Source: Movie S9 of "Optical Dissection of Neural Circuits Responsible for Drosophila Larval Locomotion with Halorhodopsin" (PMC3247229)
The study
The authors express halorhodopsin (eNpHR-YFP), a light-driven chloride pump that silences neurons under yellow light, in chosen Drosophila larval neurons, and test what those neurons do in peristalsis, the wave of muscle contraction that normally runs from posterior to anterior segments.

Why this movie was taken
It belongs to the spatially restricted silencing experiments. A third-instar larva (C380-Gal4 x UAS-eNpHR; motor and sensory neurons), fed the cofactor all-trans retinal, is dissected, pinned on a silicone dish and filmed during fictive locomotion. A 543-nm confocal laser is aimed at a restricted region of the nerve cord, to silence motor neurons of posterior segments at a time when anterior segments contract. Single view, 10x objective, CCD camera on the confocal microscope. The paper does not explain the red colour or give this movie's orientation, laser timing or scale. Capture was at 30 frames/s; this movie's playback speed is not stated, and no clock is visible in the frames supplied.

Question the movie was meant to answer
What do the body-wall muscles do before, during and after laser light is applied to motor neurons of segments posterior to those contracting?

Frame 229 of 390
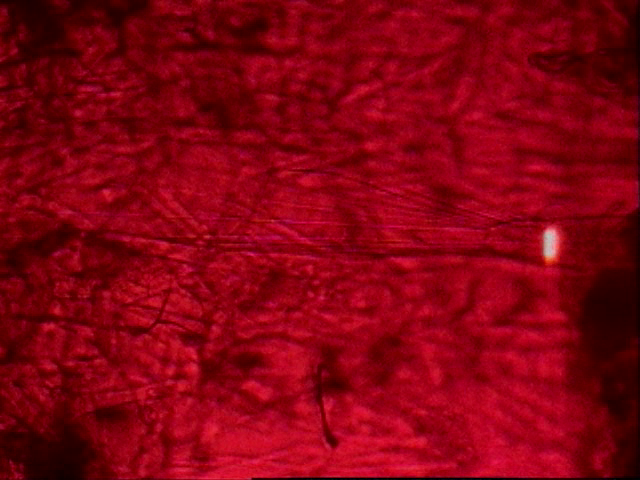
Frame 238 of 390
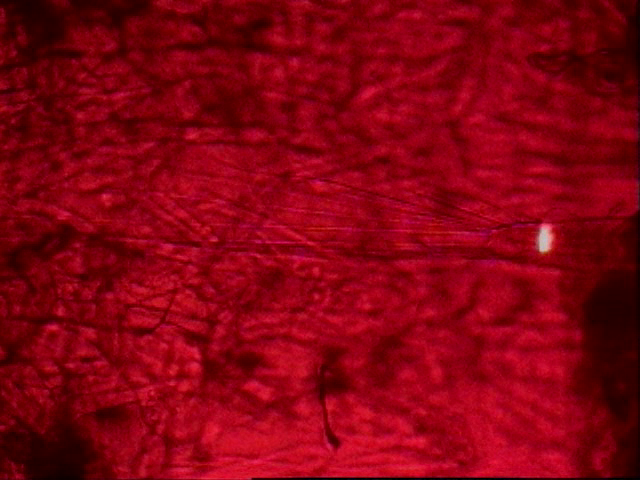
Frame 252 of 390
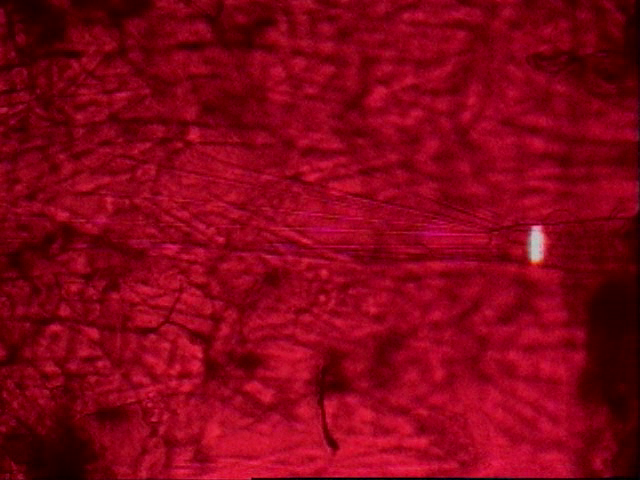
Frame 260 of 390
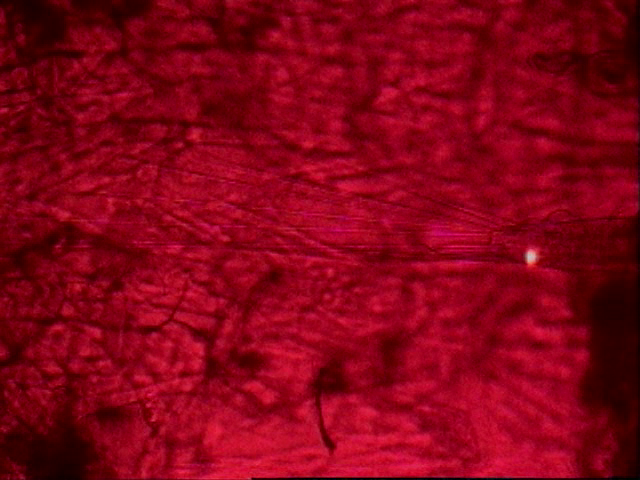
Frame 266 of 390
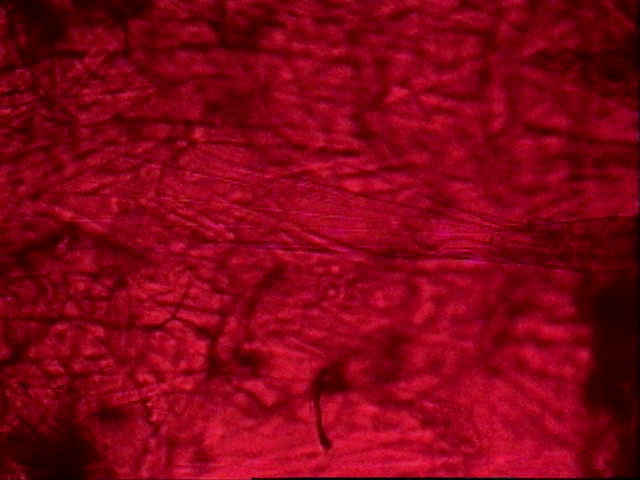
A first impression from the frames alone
The silencing beam sweeps toward the cord tip in each exposure and jumps back between them, so no neuron need have been lit throughout. Seen: between frames 226 and 260 the band creeps steadily toward the cord tip by more than its own width, while the tip hardly moves. When light returns (273) the band is back close to its first starting position, then creeps tipward again at about the same rate (273-284). Inference: this sawtooth looks like the slow axis of a raster scan. The dark gap (261-271) could then be a frame retrace or restart rather than a chosen release, and frames 272-286 a second scan cut short. Motor neurons lit at onset would be dark again before frame 260, and those nearer the tip would be lit only late. The notes treat the light as nearly continuous on one region. If the sweep is real, failure to stop the wave is weaker evidence that posterior motor output is dispensable, because each neuromere may have had only a short pulse.

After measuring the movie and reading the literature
Silencing laser is a slow repeating scan
In three movies of two dissected preparations, the light used to silence fly-larva motor neurons was not a steady patch: a thin bright line crept tailward along the nerve cord, went dark, and restarted, so any one spot was directly under the line only part of the time.

The experiment asks whether silencing motor neurons behind a travelling contraction affects it, treating the laser as a switch over a patch of cord. The first reader noticed that the band in Movie S9 creeps tailward and jumps back.

What is not tested comes first. There are no scan records, no parked-beam control, no light dose per neuromere and no neuronal recording. The optics can be read from the movies; the neurons' response cannot.

The sawtooth is real: 13 of 13 sweeps drift tailward and 9 of 9 restarts return to the starting side, in 3 of 3 laser movies from apparently two preparations. In S9 the band moves from x 551.9 to 530.7 over frames 226-260, is absent for 11 frames, and restarts at 550.2. The rates, -0.608 +/- 0.005 and -0.578 +/- 0.020 px/frame, agree within about 1.5 SE, while the cord moves slightly the other way.

The decisive case is S8, a quiescent larva whose tissue moves 2 px or less. Seven of seven sweeps start at x 571-572, and five of five gaps last five frames. S7, at half speed, repeats this at half rate. First sweeps are slightly off in rate or period, but a region-of-interest raster with its slow axis along the cord explains all three movies. The S9 gap is then most likely a scan return. The paper implies area scanning through its rectangle and photobleached patch, but plots the laser as a solid block and gives no scan timing.

The biological inference is only partly supported. Halorhodopsin currents stop within about 10-15 ms in hippocampal neurons, so release between passes is plausible. Scatter and membrane recovery could still make silencing continuous. Against the reader's conclusion, intermittent light in the one S7 stimulation held off the main A2 contraction until after the train. For it, S9 received one full and one cut sweep against three full and one cut in S7, so it is not dose-matched. S9's negative is therefore unmatched rather than shown to be weak.

One weak lead lies in S7: the contracted A3 region relaxed, shortened again and relaxed, minima 36 frames apart against a 40-42 frame scan, where the paper draws one continuous contraction. It occurs in two of three full sweeps of one stimulation and has no clear counterpart in S9.

Overall: a repeatable property of the light delivery, ordinary for a confocal microscope and incompletely described. It qualifies 'continuous silencing' and does not overturn the paper's positive finding.

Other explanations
(1) Cord moves under a fixed beam: <2%. S8 tissue is nearly still while the band sweeps, and in S9 the cord moves the other way. (2) Beam moved or re-triggered by hand: <2%. In S8, 7 of 7 sweeps start within 1 px of each other and 5 of 5 gaps are 5 frames. (3) S9's gap is an intentional release: about 5%. S9 itself has only one gap; the argument rests on regular gaps in S7 and S8. The true pause in S8 (248-333) is long and cuts a sweep short. (4) Camera aliasing alone: <2%. It can explain the alternating y, not the steady x advance. (5) Scatter, out-of-focus light and slow membrane recovery make silencing effectively continuous despite the raster: about 50%, cannot be tested here. S7's sustained A2 block fits it; the two-humped A3 contraction speaks mildly against it.

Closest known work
Nearest: PMC3247229 (source, opened), the same data with area scanning only implicit; left as new is the measured sawtooth, its period and dark gaps, in a method whose scanning nature is ordinary. PMC1808431 (opened, passages): halorhodopsin current onset and offset about 10-15 ms in hippocampal neurons; different cells, no scanning. PMC6029800 (opened, passages): eNpHR in larval motor neurons, 15 s light pulses, rebound; no beam scanning in the passages. PMC4559423 (opened, passages): FV1000 local 488-nm activation in dissected larvae; no sweep in the passages. PMC7721879 (opened, passages): OLED local light in larvae, mentions galvo scanning as an existing approach. PMC5550280 (opened, passages): cites Matsunaga 2017 on motor-neuron feedback; that paper could not be opened. PMC13707375, Zapit (not opened, search abstract): laser-scanning optogenetics as an established technique.

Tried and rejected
Phase correlation of the cord patch returned about zero where template matching saw shift; discarded as unable to detect known motion (a check against 8, 22). Template matching in other S9 patches lost lock after about frame 250 and is not used. The first pass on S7 and S8 counted title-text and speckle pixels; replaced by median-subtracted detection. Motion energy in S7 could not separate contraction from relaxation; replaced by flow and strain. Scan-locked contraction in S9 was sought and not found: no clear two-humped contraction; small plateaux under 1 px were not interpreted, and the 500-550 px strip relaxes abruptly at about 284-288, near light-off, a single event. Converting S9 frames to seconds was rejected: playback speed is unknown.

